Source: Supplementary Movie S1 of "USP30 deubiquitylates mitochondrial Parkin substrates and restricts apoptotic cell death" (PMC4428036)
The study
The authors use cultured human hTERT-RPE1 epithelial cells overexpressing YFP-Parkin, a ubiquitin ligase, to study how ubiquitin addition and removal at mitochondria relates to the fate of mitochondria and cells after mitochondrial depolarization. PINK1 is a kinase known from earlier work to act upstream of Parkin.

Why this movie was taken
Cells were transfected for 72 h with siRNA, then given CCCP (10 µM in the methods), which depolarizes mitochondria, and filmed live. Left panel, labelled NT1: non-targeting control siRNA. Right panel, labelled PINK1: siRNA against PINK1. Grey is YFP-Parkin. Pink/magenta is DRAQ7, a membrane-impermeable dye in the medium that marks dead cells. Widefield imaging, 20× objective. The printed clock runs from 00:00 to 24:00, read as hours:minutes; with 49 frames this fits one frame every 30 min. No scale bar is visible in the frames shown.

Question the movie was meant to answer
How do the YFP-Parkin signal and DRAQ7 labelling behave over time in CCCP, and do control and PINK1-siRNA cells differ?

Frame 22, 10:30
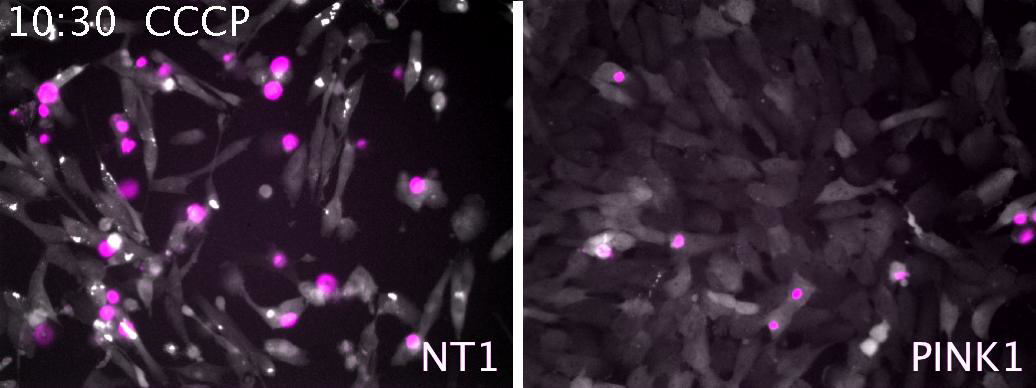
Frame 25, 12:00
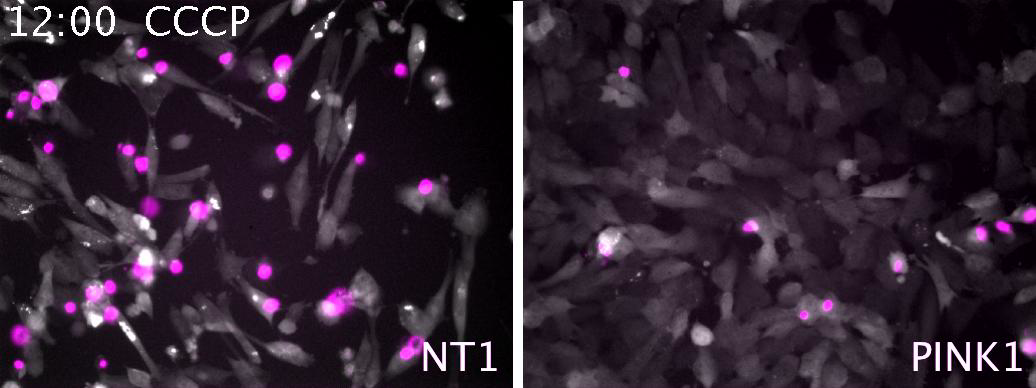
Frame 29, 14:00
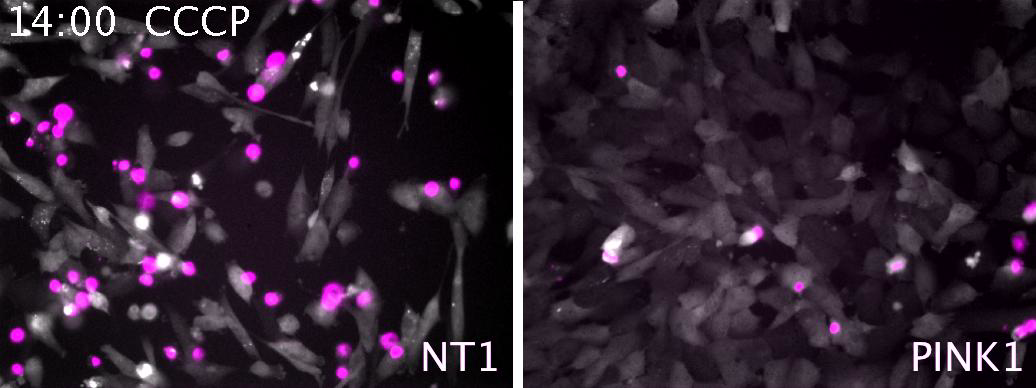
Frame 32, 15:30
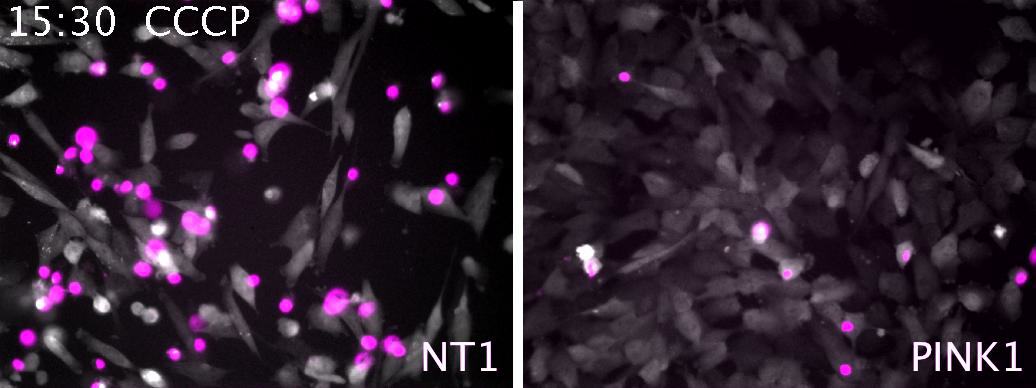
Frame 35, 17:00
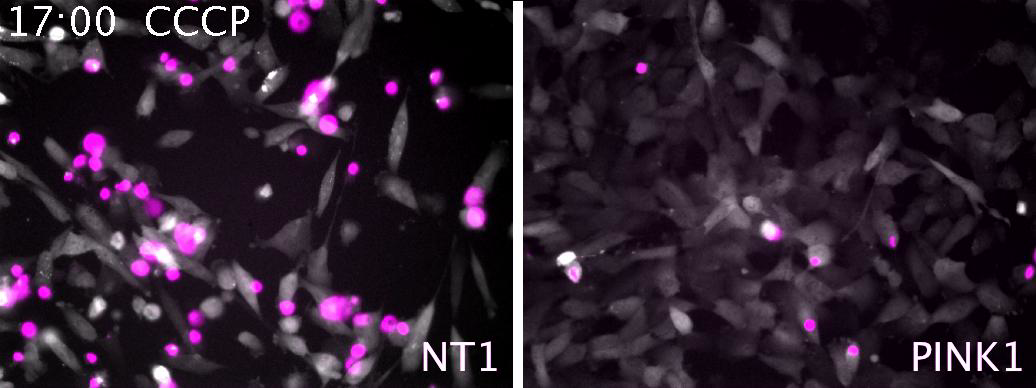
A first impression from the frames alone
Compact Parkin foci appear to break up into fine scattered specks before YFP-Parkin becomes smooth in survivors. By about 04:00 Parkin sits in one or a few dense foci per control cell. From about 11:30 to 19:30 several spread, DRAQ7-negative survivors instead carry many small, dim specks scattered through the cell body, while neighbours are already smooth. If one cell passes through these states, the clump is being dismantled rather than simply fading. Possible causes are deubiquitination with Parkin release, mitophagy with YFP quenched in acidic lysosomes, or new mitochondrial fragments being re-marked while CCCP persists. The specks could also be autofluorescent lysosomes or leftover clump pieces. CCCP is not shown being washed out, so loss of the Parkin signal under continuing stress is itself unexplained.

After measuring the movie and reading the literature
Parkin clumps often break into specks, then clear
In control cells under the mitochondrial poison CCCP, about half of the Parkin-marked clumps whose loss could be followed broke into small specks before vanishing and the rest just shrank, which fits the piece-by-piece destruction of mitochondria that the source paper already describes.

The movie carries no marker for mitochondria, autophagosomes, lysosomes or membrane potential, so what the specks are, and why Parkin leaves, cannot be tested in it. What can be tested is whether one cell passes from clump to specks to smooth.

It does, in some cells. From compact foci sampled at random by a script, nine clump losses could be followed well enough to score by eye. Five broke into specks first, two of five in this movie and three of four in the DMSO panel of Movie S2; the other four shrank to a dot and faded with no specks. Most other sampled foci persisted or could not be tracked, and scoring was unblinded. A hand-picked cell shows the break-up most clearly: a saturated clump is replaced by scattered specks between 12:30 and 14:00. That cell never becomes smooth; specks remain to about 23:30.

Population counts agree only partly. Compact foci fall and dim specks rise in control cells, while epoxomicin keeps clumps with few specks. But faint specks also build up late in PINK1-depleted cells, and a stricter count falls with time and matches its noise control at 16:00. The dimmest late specks may therefore be background or residual bodies. Movie S3's control is the same field as S2's, so there is only one independent repeat.

The source paper supplies the likely cause. It states that LC3 engulfs small fragments of Parkin-tagged mitochondria at 8 h, and that larger aggregates are transient and gradually consumed, leaving most control cells without mitochondria by 12 h. Fig S2B shows clump and specks in one cell at 8 h. Fig 2B and Fig S1A show the matrix protein TIMM44 largely gone by 12 h, although its loss by 8 h is weaker in Figs 3D and S3F. PINK1 remains elevated at 12 h: this argues against CCCP having worn off by then, but also means some recruiting signal may outlast the clumps.

So the reader's sequence is real in several survivors. Its claim of dismantling rather than fading holds for about half of the scorable losses, and its view that signal loss under continuing CCCP is unexplained does not hold, since removal of mitochondria explains it. Live disassembly of Parkin-labelled aggregates was later shown in HeLa cells with an actomyosin mechanism (PMC6393429), and CCCP-induced LC3B-associated puncta in PMC11864704. What is left as new is small: live per-cell counts and one cell with long-lived specks. This is ordinary mitophagy, already in the source paper.

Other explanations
1. Deubiquitination releases Parkin from intact mitochondria, main cause: about 5%. For: USP30 opposes TOM20 ubiquitylation; the 4 of 9 losses without specks could look like this. Against: matrix TIMM44 is lost by 12 h. Test needed: live matrix marker; not possible.
2. CCCP loses activity, potential recovers: about 3%. For: potential not measured; no replenishment mentioned in the Methods passage. Against: PINK1 stays elevated through 12 h of CCCP, as expected if depolarisation continues; TIMM44 lost. After 12 h it is untested. Epoxomicin clumps persist, but the drug itself may block dispersal.
3. Autofluorescent or residual lysosomal bodies: under 5% for the burst at about 10:00-15:00, about 20% as part of the dimmest late specks. For: faint specks rise in PINK1 cells, S1 counts equal noise at f33. Against for the burst: specks emerge directly from clumps.
4. Re-marking of new fragments: about 3%; not testable.
5. Noise, compression, focus: under 2% for the tracked sequences; possible for part of the late population counts.

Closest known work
Nearest: PMC4428036 (source, opened): same line, drug, clump, LC3-engulfed specks, diffuse Parkin, in fixed cells and prose. Left as new: only per-cell live counts and specks after 12 h.
PMC6393429 (opened in part): live HeLa; Parkin-labelled mitoaggregates disassemble by fragmentation and long-range dispersion with actomyosin, beside autophagy initiation sites. Same sequence; light damage, 90-100 min rather than hours.
PMC11864704 (opened by keyword): CCCP; aggregates and LC3B-associated mitochondrial puncta, proteasome-dependent steps; fixed time points.
PMC4490499 (opened by keyword): YFP-Parkin RPE1, 10 µM CCCP 24 h, clearance by mitochondrial content; no clump dispersal in passages returned.
PMC10930636 (opened by keyword): GRAF1 and clustering; less close.

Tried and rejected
Loose spot counter rose in PINK1 cells and was dropped. The second detector also scores 67.9 and 49.8 specks per 10,000 px at S2 frame 1, so it is not specific; only f9 onwards compared. The relative-contrast detector mixes foci and specks, falls with time in NT1, and reads higher in epoxomicin because clumps remain. The automatic focus tracker lost or confused many foci; those were not counted. S3 NT1 rejected as a repeat (same field). Rejected: 'all clumps scatter', 'all speckled cells turn smooth', and an abrupt shattering switch (rested on one cell; other losses look gradual).

